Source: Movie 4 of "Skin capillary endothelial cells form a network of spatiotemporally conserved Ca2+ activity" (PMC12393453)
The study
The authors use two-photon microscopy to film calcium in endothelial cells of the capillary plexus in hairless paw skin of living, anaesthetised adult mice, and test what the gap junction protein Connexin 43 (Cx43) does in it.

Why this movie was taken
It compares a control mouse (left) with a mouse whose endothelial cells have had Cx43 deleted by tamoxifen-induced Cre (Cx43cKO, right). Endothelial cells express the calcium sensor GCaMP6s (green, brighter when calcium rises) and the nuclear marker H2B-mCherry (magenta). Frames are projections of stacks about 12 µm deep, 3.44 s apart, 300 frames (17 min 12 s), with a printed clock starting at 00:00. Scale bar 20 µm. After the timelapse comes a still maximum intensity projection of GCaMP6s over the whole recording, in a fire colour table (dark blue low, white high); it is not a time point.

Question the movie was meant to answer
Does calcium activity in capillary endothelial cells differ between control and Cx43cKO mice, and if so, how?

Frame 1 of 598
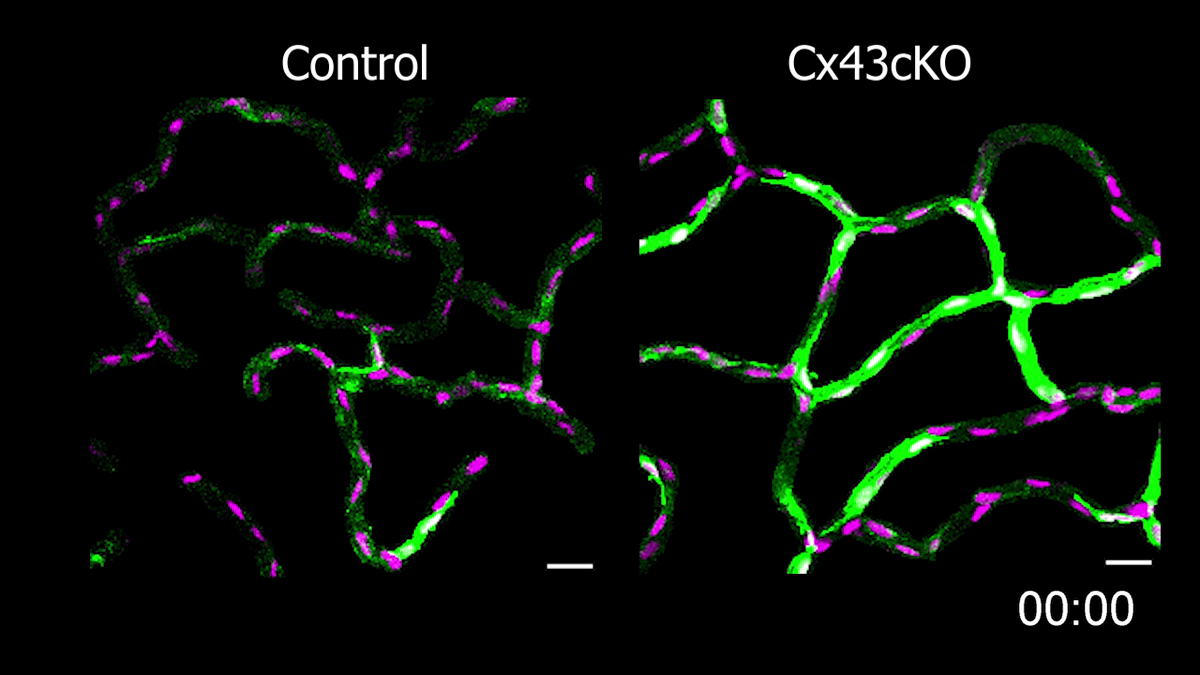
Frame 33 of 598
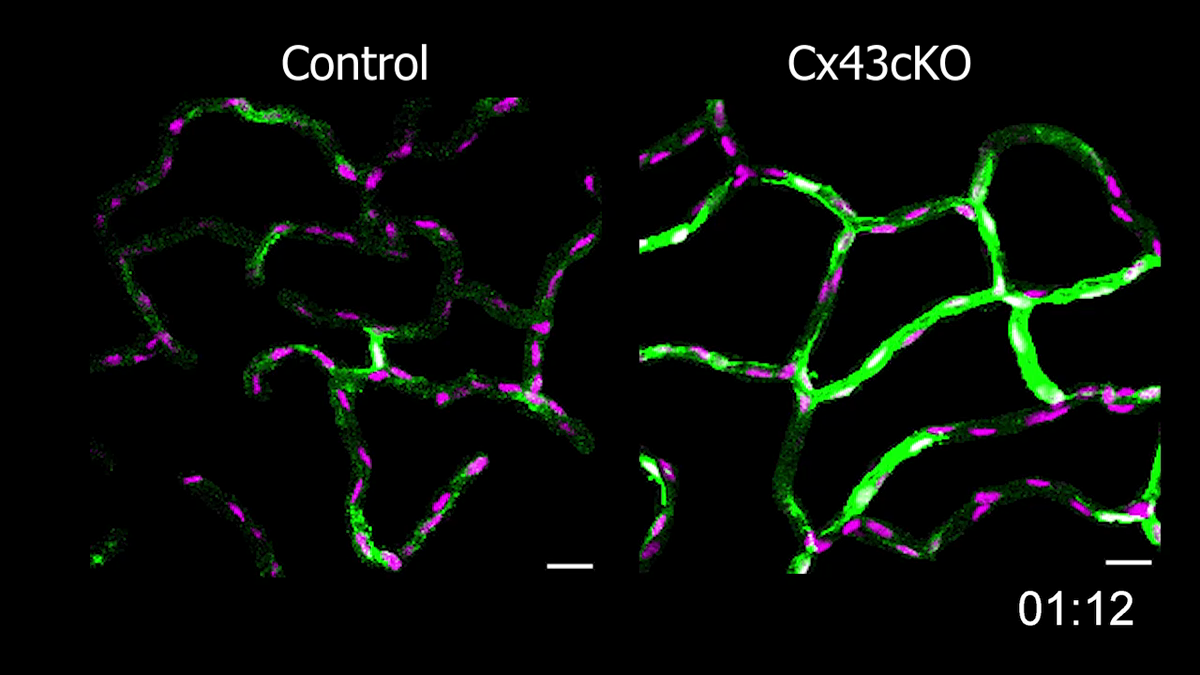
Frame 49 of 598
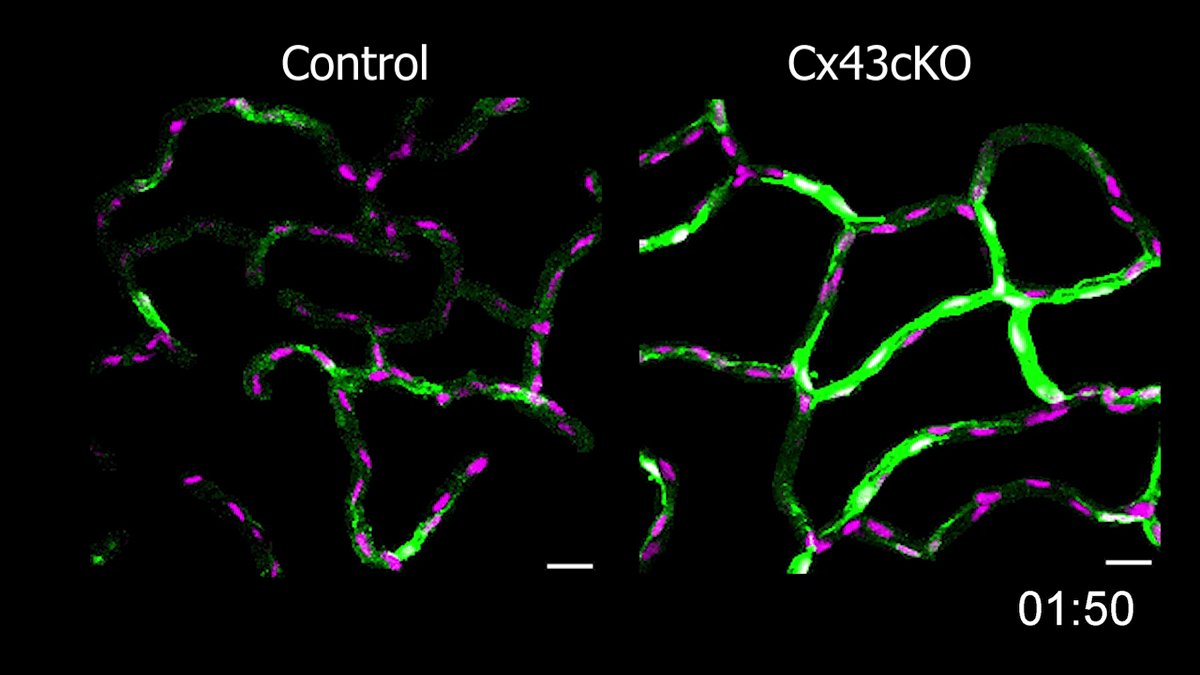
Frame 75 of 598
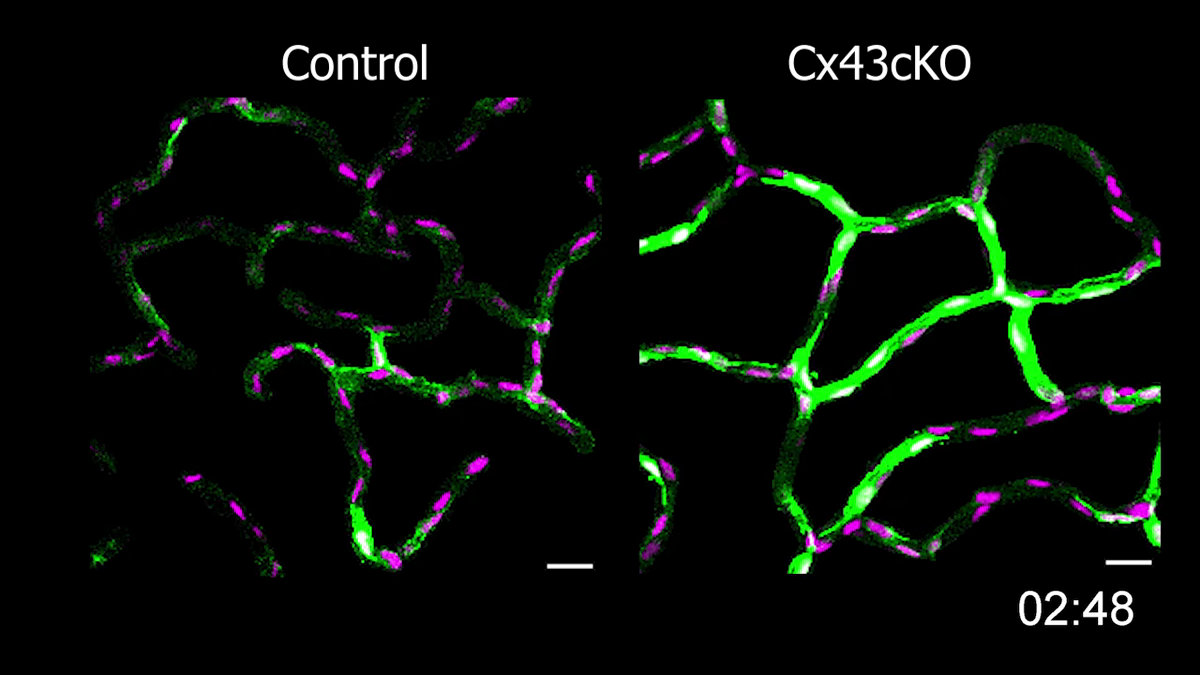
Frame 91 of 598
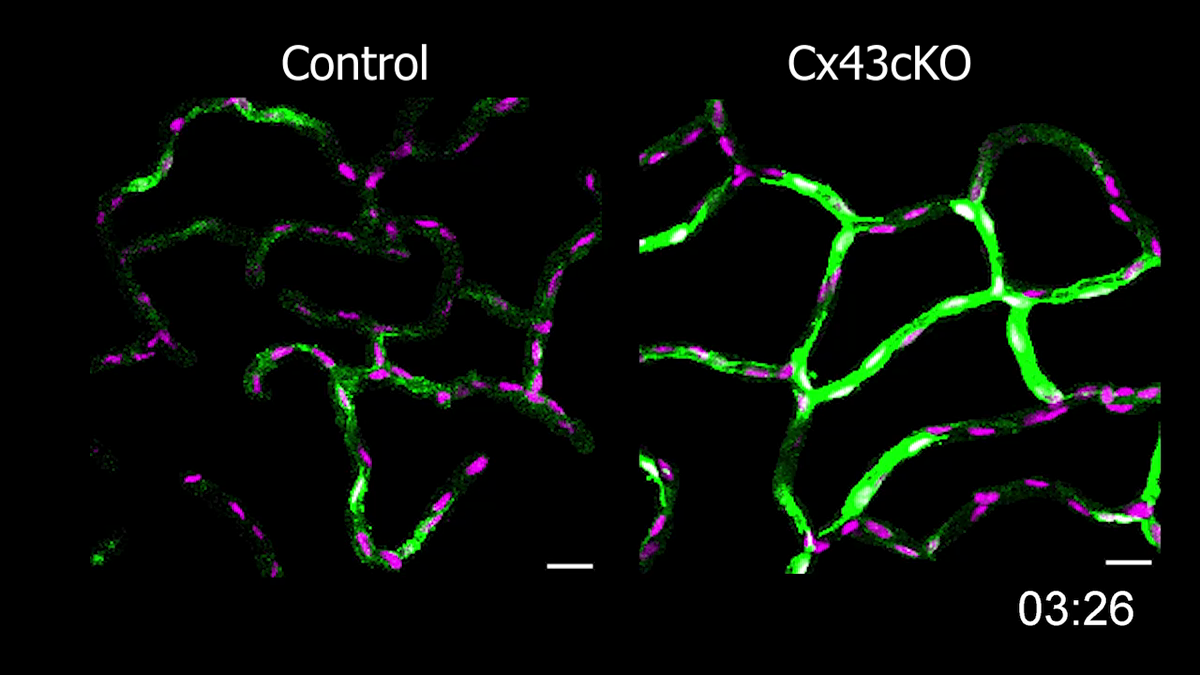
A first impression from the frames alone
Sharp borders of the plateau conflict with a simple shared-voltage explanation. Seen: sustained bright wall ends abruptly next to wall that stays low for minutes. Established: endothelial cells are commonly electrically coupled through several connexins. Inference: if voltage-gated entry sustains the plateau, as the reported nifedipine effect suggests, coupled neighbours should share the voltage. Either electrical coupling is lost at these borders, or only some cells have the entry pathway. The two possibilities predict different voltage maps.

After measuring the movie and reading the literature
Sharp calcium borders between neighbouring capillary wall cells
In one movie of mice lacking a gap junction protein, capillary wall with calcium stuck high ends abruptly at wall with low calcium, but brief signals in normal capillaries have equally steep edges and long-lasting strong borders were no more common in the other knockout movies, so the borders say little about shared voltage.

Not tested by any movie: voltage, coupling, pericyte position with calcium, or sensor level. What follows concerns calcium-sensor brightness.

Capillary endothelium is usually thought of as an electrically joined sheet. The first reader saw sustained high calcium stop abruptly beside low calcium in the Cx43 knockout and argued that this conflicts with a shared voltage driving voltage-gated entry.

The borders are partly as described. In 6 of 7 axial kymographs, wall averaging 171-217 grey levels gives way to wall at 25-52 over 1.4-9.3 µm and stays put for the recording. The seventh, the left stem of the loop, is graded. An automatic analysis that keeps to the vessel found strong lasting borders in 7 of 17 knockout segments and 2 of 19 control segments of this movie, though among the named borders only the right loop end passed. Half to 70% of bright pixel-frames in two sampled stretches are clipped.

Two results go against reading the borders as special. First, steepness is ordinary: brief steps in the control panel have the same width (2.6 µm, 54 sites) as lasting knockout borders (2.7 µm, 8), with the method's floor near 1.3 µm. Second, at that setting strong lasting borders are not more frequent in the other untreated knockout panels (3 of 63 segments) than in controls (4 of 79); softer settings give at most a modest excess. What does repeat, in 4 of 4 other untreated knockout panels, is the plateau, which is the paper's own result.

The inferred conflict rests on premises the paper undercuts. Skin endothelial cells have almost no CACNA1C transcript while pericytes do, and the authors place the nifedipine target on neighbouring cells. Cx37 is far below Cx43 and Cx40 near zero, neither compensating. Shared voltage would not imply shared calcium either: without voltage-gated entry, calcium depends on each cell's channels and stores (inference; driving force). Artery endothelium, though coupled, confines spontaneous release to single cells. So the first reader's two options omit the likeliest class: cell- or cluster-specific input, perhaps from patchy mural cells (untested).

Sensor level remains a caveat. In one nifedipine pair all 11 regions fell but kept rank (r=0.90) and most contrast. In Movie 5, 4 of 6 ROIs rose over 14 days and 2 fell, so reporter level is unlikely to be the sole cause.

Correction: my earlier control V-vessel width is withdrawn; that path left the vessel.

Verdict: observation partly confirmed, interpretation not supported, interest low. A useful test would image labelled pericytes and endothelial calcium together after Cx43 loss.

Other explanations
(1) Local mural input: L-type-bearing pericytes act on the ECs they contact. For: expression data and patchy aSMA-RFP cover; verapamil and nifedipine effects, and no comparable loss with the other blockers in Fig S4. Against: no image shows pericytes with calcium. About 30% as the upstream cause; compatible with the main reading. (2) Electrical uncoupling at the borders. For: low Cx37/Cx40. Against: equally steep steps occur with Cx43 present; it does not explain why one side is high. About 15%; steepness cannot exclude it. (3) Unequal reporter level or display scaling. For: in one nifedipine pair 11 of 11 regions fell (to 0.38-0.91 of before) yet kept rank (r=0.90) and most contrast (max/min 4.62 to 3.75). Against: in Movie 5, 4 of 6 hand ROIs rose over 14 days (e.g. 107 to 176) while 2 of 6 fell (148 to 111, 147 to 137), so it is not a uniform gain change; control wall with the same reporter rarely holds plateau level. About 15% as main cause, probably adds to contrast. (4) Mosaic Cx43 deletion: bulk CD31-sorted cKO EC Cx43 mRNA near zero; protein persistence not tested. About 5%. (5) Focus or drift: unlikely, borders fixed in 6 of 7 kymographs and dim wall visible.

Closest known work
Nearest: PMC12393453 (opened; source) and PMC13320711 (opened, passages; PNAS version): same data, clusters and heterogeneity reported; left as extra here is only the border measurement and its failure to separate cKO from control by steepness. PMC4836367 (opened, passages): intact artery endothelium has clusters of like acetylcholine sensitivity, attributed at least partly to receptor level, and spontaneous Ca2+ release stays in single cells despite coupling; same principle, differs in vessel, agonist, time scale and no Cx43 deletion. PMC8861442 (opened, passages): review of tight EC coupling, hyperpolarisation raising EC Ca2+ driving force, voltage-gated Ca2+ channels in mural cells. PMC4865043 (abstract only): endothelial and pericyte potential in descending vasa recta. PMC13405336 (abstract only): review reporting CaV channels in some ECs, so their absence here rests on the source paper's qPCR.

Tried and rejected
Border steepness as a knockout signature: rejected. Strong lasting borders as a knockout signature across movies: came out against at the strict setting (3/63 vs 4/79) and depends on threshold. Control V-vessel hand path: withdrawn, partly off the vessel. Nifedipine as a sensor normaliser: inconclusive (one region pair, rectangular ROIs, unknown scaling). Bright-dim correlation (-0.23 to +0.21): uninformative because plateaus clip. Onset of new plateau cells in the DMSO-after panel: not clean enough. Sigmoid fit fails on the left loop stem. The automatic analysis cannot test borders within about 8 µm of a branch point. Movie 6 was not opened (limit of 5 movies).

